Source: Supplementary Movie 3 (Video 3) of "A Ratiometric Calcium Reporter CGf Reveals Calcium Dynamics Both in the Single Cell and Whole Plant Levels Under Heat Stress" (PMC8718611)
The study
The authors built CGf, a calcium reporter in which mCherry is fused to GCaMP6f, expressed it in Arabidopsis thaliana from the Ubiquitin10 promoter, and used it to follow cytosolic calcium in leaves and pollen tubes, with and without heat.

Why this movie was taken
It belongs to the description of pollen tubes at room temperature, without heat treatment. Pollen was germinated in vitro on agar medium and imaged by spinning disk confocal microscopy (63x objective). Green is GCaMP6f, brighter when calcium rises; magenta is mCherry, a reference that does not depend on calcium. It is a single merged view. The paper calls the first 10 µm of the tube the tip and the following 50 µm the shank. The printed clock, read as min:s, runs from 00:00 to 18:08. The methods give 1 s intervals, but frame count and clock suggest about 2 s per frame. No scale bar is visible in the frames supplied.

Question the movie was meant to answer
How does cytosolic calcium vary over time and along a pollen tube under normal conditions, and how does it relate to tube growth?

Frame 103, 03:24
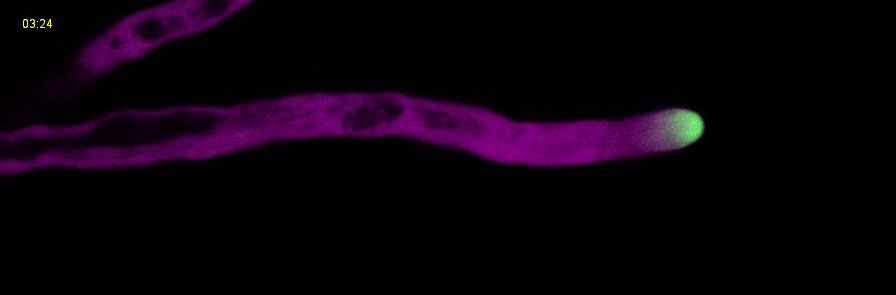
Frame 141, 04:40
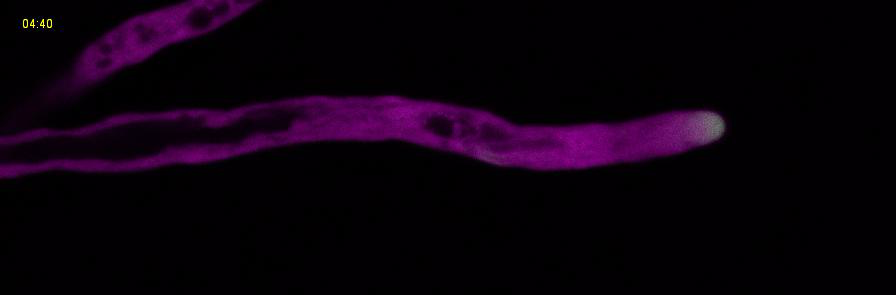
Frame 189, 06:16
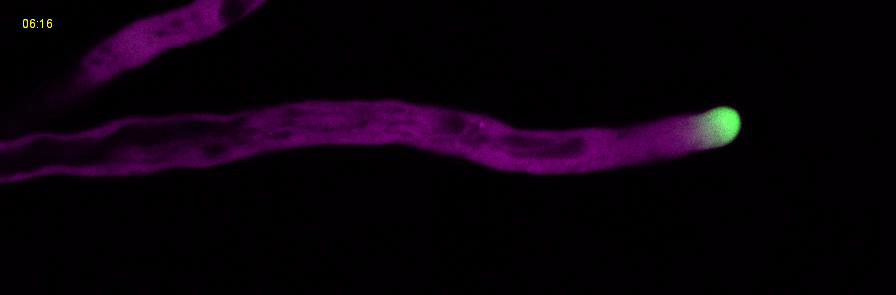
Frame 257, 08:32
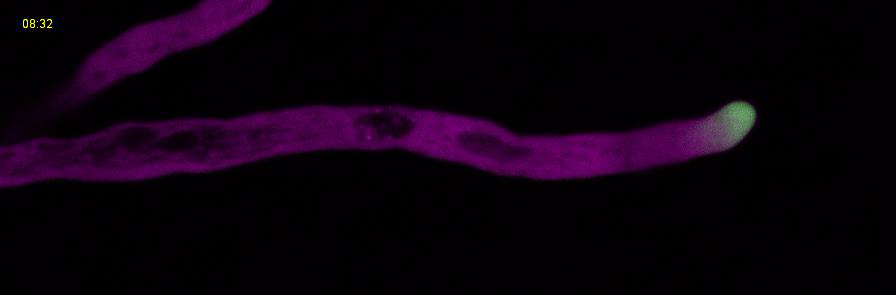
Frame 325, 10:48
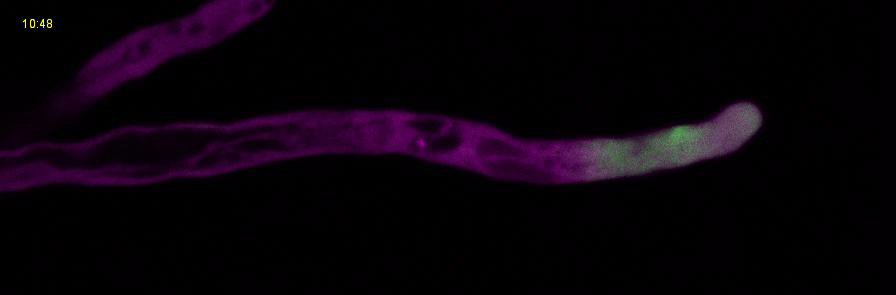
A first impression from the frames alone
A strong, sharply bounded calcium flare surrounds the probable vegetative nucleus. Seen: at 06:44 GCaMP6f fills the cytoplasm along the whole length of the pale body and outlines it. It stops within about one tube width at both ends, while cytoplasm between it and the apex stays low. It fades and returns until 06:58. The match between the flare and the body's length is not explained by an apical source. Inference: stores at the nuclear envelope or nearby ER may release calcium, or membrane channels may open there. Restricted diffusion between the body and the wall could also hold the signal.

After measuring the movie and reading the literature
Calcium flare beside nucleus is a published flicker
A brief burst of calcium did surround the probable nucleus of this pollen tube, but the paper already shows this very burst, and in this tube most such bursts peak where that body is not.

What could not be tested comes first: these movies contain no nuclear, ER or store marker and no drug treatment, so the source of the calcium is unknown. The question they can answer is whether flares follow the nucleus.

At 06:44 a bright patch appears far behind the tip of this pollen tube, around a pale elongated body that is probably the vegetative nucleus. It is real. Green signal rises from 1.5 to 67.5 in one frame, decays over about three frames, returns more weakly and is gone by frame 211. Cytoplasm between patch and tip stays dark, so the calcium did not arrive from the apex. mCherry is steady in the same pixels. The patch is a smooth hump about two tube widths wide, not sharply bounded; it fades before the ends of the body and is brightest in outer cytoplasm.

The link to the nucleus is not supported in this tube. Of 30 flare frames from 27 episodes, 16 frames miss the body altogether, even at 20% of peak, and 3 frames from two episodes match its extent. Flare peaks fall inside the body in 5 of 27 episodes, against 7.7 expected by shuffling (p=0.97). A simulated tight link would have been detected almost always (power 0.96-1.0). Using the brightest pixels, so that the dark body cannot dilute the signal, gives 7 of 27 against 7.7. mCherry depletion, which marks the body without hand-reading, is absent at flare peaks (rank 0.60; body centres 0.28; chance 0.5).

Some results go the other way. Frame 203 is centred within 5 px of the body and is wider in mean green than any body-free flare (86 against at most 63 px). By episode the width difference is uncertain (4 against 22 episodes, p=0.06) and ranges overlap with other measures. The nucleus might therefore stretch a flare, and a few nucleus-linked flares among many unlinked ones remain possible. All this rests on one tube, with body ends read by eye.

An independent second tube in Movie 4 also has shank flares; in frame 72 the strongest fills cytoplasm beside the dark elongated body. Its nucleus was not tracked, and Movies 5-7 lack the resolution.

The source paper already shows this event: Figure 5A as 'flicker 2', Figure 5D as a trace near 6.75 min with its second hump. Its text calls flickers dispersed and unsynchronised with the tip. Figure 6 and the supplement add nothing on their position. The nearest other paper opened, PMC7529407, reports calcium peaks inside the vegetative nucleus, not these cytosolic flares.

Verdict: real and already published; its place around the nucleus is probably coincidence.

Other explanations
1. Release from nuclear envelope or perinuclear ER for this particular event (about 10%). For: f203 is centred within 5 px of the body and lights the strand between its lobes; f136 and f208 match its extent. Against: no enrichment in 27 episodes (p 0.75-0.97 by three signal measures), brightest at the outer cortex. A minority of nucleus-linked events among many unlinked ones is not excluded. 
2. The body slows diffusion or thins the cytoplasm, so that a flicker spreads lengthwise (about 30% as a contributor). For: mean-green widths with peak in the body 42-111 px, elsewhere 27-63 px. Against: by episode, without tip-joined f69, median 65 (n=4) against 45.5 px (n=22), p=0.06, not established; with brightest pixels or G/R the ranges overlap (47-116 against 31-71; 55-101 against 27-67). 
3. Flickers recur at fixed places in the tube (about 30%). For: peaks repeat around x 490-560 and 185-240; spread 40.5 px in the laboratory frame against 59.2 in the body frame. Against: that difference also arises if the two are merely independent, so it does not show fixed sites; the source says repetition is not necessary. 
4. Artefact (about 2%): mCherry stable, no green saturation, tube unmoved, decay over several frames. 
5. Body is a vacuole (about 10-15%): would leave the main result unchanged.

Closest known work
PMC8718611 (source, opened in passages and figures): the same event, named and plotted as flicker 2. Left as new: only the negative comparison of flicker position with the body, in one tube. 
PMC7529407 (Moser et al. 2020, opened): nuclear YC3.6 in growing Arabidopsis pollen tubes, 3.5 nuclear calcium peaks per 10 min in wild type; the authors favour release from a nuclear store and call for mapping of shank cytosolic calcium against nuclear position. Same: calcium transients around the vegetative nucleus. Differs: sensor inside the nucleus. 
PMC5853864 (Damineli et al. 2017, passages opened): tip oscillations and arrest spikes; no localised flicker in the passages returned. 
Keinath 2015 and Diao 2018, cited by the source for flickers, were not found and not read.

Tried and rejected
Bleed-through, saturation, focus jump: not seen. Frame-level shuffle, flares within 50 px of body centre: 9 against 10.4, p=0.85; it treated frames of one episode as independent, so it was redone by episode with a power check. An apparent avoidance of the body with mean green (4 of 14 against 7.5, lower-tail p=0.02) vanished with brightest pixels (7 of 15 against 7.3), so it is a dilution effect and is not claimed. My first claim that on-body flares are wider than all others is weakened. Fixed hot spots: smaller laboratory-frame spread is not proof, claim dropped to a possibility. Movie 4 second tube: low-threshold detection gave 450 components from elevated early baseline; a higher cut gave 36 detections, not used for statistics. Body ends were hand-read with the flare in view. Pixel-to-micron scale not resolved.

